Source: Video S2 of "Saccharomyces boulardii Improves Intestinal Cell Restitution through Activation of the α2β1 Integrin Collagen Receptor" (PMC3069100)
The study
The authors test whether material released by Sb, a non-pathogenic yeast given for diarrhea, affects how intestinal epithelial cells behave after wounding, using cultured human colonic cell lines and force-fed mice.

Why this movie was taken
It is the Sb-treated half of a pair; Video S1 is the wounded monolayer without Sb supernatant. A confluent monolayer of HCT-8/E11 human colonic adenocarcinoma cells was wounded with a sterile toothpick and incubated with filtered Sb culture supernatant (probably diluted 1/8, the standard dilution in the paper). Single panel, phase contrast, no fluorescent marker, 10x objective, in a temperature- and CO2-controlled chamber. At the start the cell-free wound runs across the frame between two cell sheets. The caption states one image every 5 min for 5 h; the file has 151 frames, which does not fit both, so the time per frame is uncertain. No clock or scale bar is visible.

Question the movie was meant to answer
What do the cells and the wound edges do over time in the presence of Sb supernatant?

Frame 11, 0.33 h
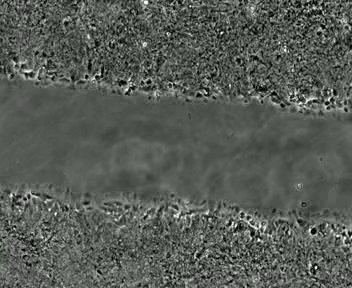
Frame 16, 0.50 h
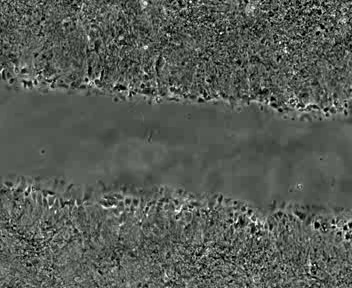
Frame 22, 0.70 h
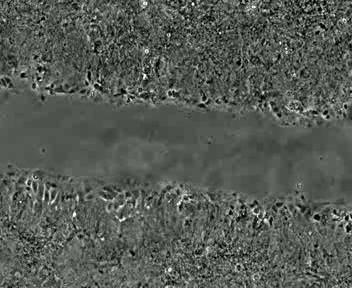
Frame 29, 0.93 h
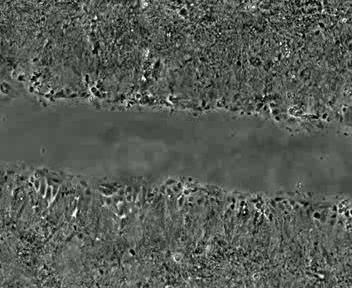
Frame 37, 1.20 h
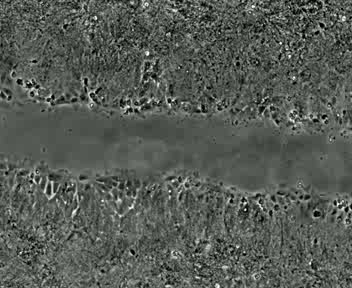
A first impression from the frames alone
A zone of smoother, aligned cells spreads backward through both sheets. Frames: at 0 h both sheets are coarse and granular up to the edge. A smoother zone with streaks pointing toward the wound appears behind the margins and widens. By 4 to 5 h coarse texture remains mainly in the far parts of both sheets. Established: in other epithelial sheets, motion and stretch pass backward from a free edge through cell junctions. Inference: the border of this zone may mark how far followers have been recruited, and its reach may set how long the edges can keep moving. Focus or compression could also soften texture.

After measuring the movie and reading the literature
A fixed-depth band stretches as wound closes
As a gut-cell wound treated with yeast supernatant closes, a band of cells behind each edge moves together from early on and is drawn out toward the gap, so the smooth zone widens without the motion itself spreading backward over hours.

Are the cells behind a wound edge called into motion row by row, or does a band move at once? The first reader saw a smooth, streaked zone spreading backward and suggested recruitment of followers.

Limits come first. Nuclei, junctions and cell height cannot be seen, so thinning and cause are untested. There is one treated and one untreated field.

The zone is real in both sheets of the Sb movie. Coarse, directionless texture loses about half its contrast behind each margin and gains streaks pointing at the gap, while far parts stay coarse in the same frames. The grain lengthens toward the wound only, which blur would not do.

Its backward spread is early. The rear border retreats mainly in the first 30-60 frames, then hardly moves; later widening comes mostly from the margin advancing. Tracking the tissue shows up to about threefold stretch near the margin, possibly overstated in the lower sheet. Motion itself does not travel inward: the depth at which displacement halves stays level or shrinks, and deeper tissue reaches half its displacement no later in 11 of 12 segments. Block matching, which avoids flow smoothing, agrees. The same code detects planted spreading and planted delays of a quarter frame per pixel, so a slow wave would have shown; one lasting only a few frames, or deeper than the view, would not.

The untreated movie is mixed. A weaker streaked band forms in both sheets, but timing rises with depth in 6 of 12 segments, chiefly in the lower sheet. Inward spread is therefore not excluded there, and I claim its absence only for the Sb field. Reach is no deeper with Sb.

Does stretch cause the texture change? Within each sheet they follow each other closely, but a rule fitted on one sheet predicts the other poorly, and alignment lags stretch in the upper sheet though not the lower. A separate, slower alignment response, or regional optics, may contribute.

The source paper measures speed, closure, division and integrins; Figures 1, 2 and 6 show no analysis of followers. Few cells divide, so stretching or rearrangement must supply most of the cover, which is inference. Follower stretch behind free edges is well known, as are backward stretch waves in MDCK and DA3 cells, the nearest work. What remains is one treated gut-cell field whose motion lacks such travel. Nuclear tracking in replicate wide fields, with faster early frames and junctions disrupted, would decide it.

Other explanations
1. Recruitment of motion travelling backward over hours: ~7% for the Sb movie. For: the texture border retreats early, known in MDCK and DA3 cells. Against: falling half-time with depth in 11 of 12 segments. For the untreated movie it is not excluded: half-time rises with depth in 6 of 12 segments.
2. Alignment spreading with its own lag behind nearly simultaneous motion: ~25%, and the main live rival. For: upper sheet lag and deepening of order, failed cross-sheet prediction. Against: no lag in the lower sheet or in contrast.
3. Focus or compression as main cause of texture loss: ~5%. For: the untreated movie has a whole-field optical change (frame SD 26 at 46, 34 at 61, 46 at 76), compression smooths weak texture, and regional focus or sheet height could explain why the two sheets follow different rules. Against: graded by distance, with directional grain.
4. Sb-specific effect: cannot tell, one field each. Final displacement at 8 px depth 52/31 px with Sb, 30/30 px without; half-depth 22/17 v 26/24 px. Reach is not deeper with Sb.

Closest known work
Nearest: PMC4109844 (opened), DA3 and MDCK scratch assays with acceleration and strain-rate maps by distance and time. Same: follower stretch behind a wound. Differs: HGF gives backward waves of acceleration and stretch; untreated acceleration and strain rate spread inward smoothly without a distinct front. Left as new here: in one Sb-treated gut-cell field displacement shows no inward travel in tissue coordinates.
PMC7591531 (opened): MDCK cells enlarge and elongate near a free edge; the gradient moves retrograde between 4 and 24 h.
PMC5990758 (opened): MDCK without division; speed set by density; backward waves of period ~2 h over millimetres.
PMC3994776 (opened): fly wounds; several rows stretch toward the wound and intercalate.
PMC3569445 (opened): T84 gut cells flatten (7.2 to 3.2 um) and more than double in area with PMA, closing wounds by spreading.
PMC3167843 (opened): scratched sheets; straightness of submarginal motion falls with distance.
PMC3447864 (opened): same group's later Sb paper; closure and integrins, no follower stretch in the passages read.

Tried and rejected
My first draft said the untreated sheets behave alike; segment-wise analysis contradicted it and I withdrew it. A single stretch-to-texture rule for both sheets was tested and failed. Sb deepening the reach was tested and rejected. Wound segmentation by texture failed once the gap narrowed. Stretch at the ends of the tracked range (0.4-0.8) is an edge effect and was ignored. Untreated contrast after ~frame 60 was not used because of its whole-field change. Instantaneous speed reaches further in lab distance with time in the upper sheet (1/e 23 to 46 px) but not the lower (22 to 20); counted as a measurement partly against, though stretched tissue alone would give it. Nuclear counts are impossible at 352x288 px. A further search for fixed-depth stretch found nothing relevant.

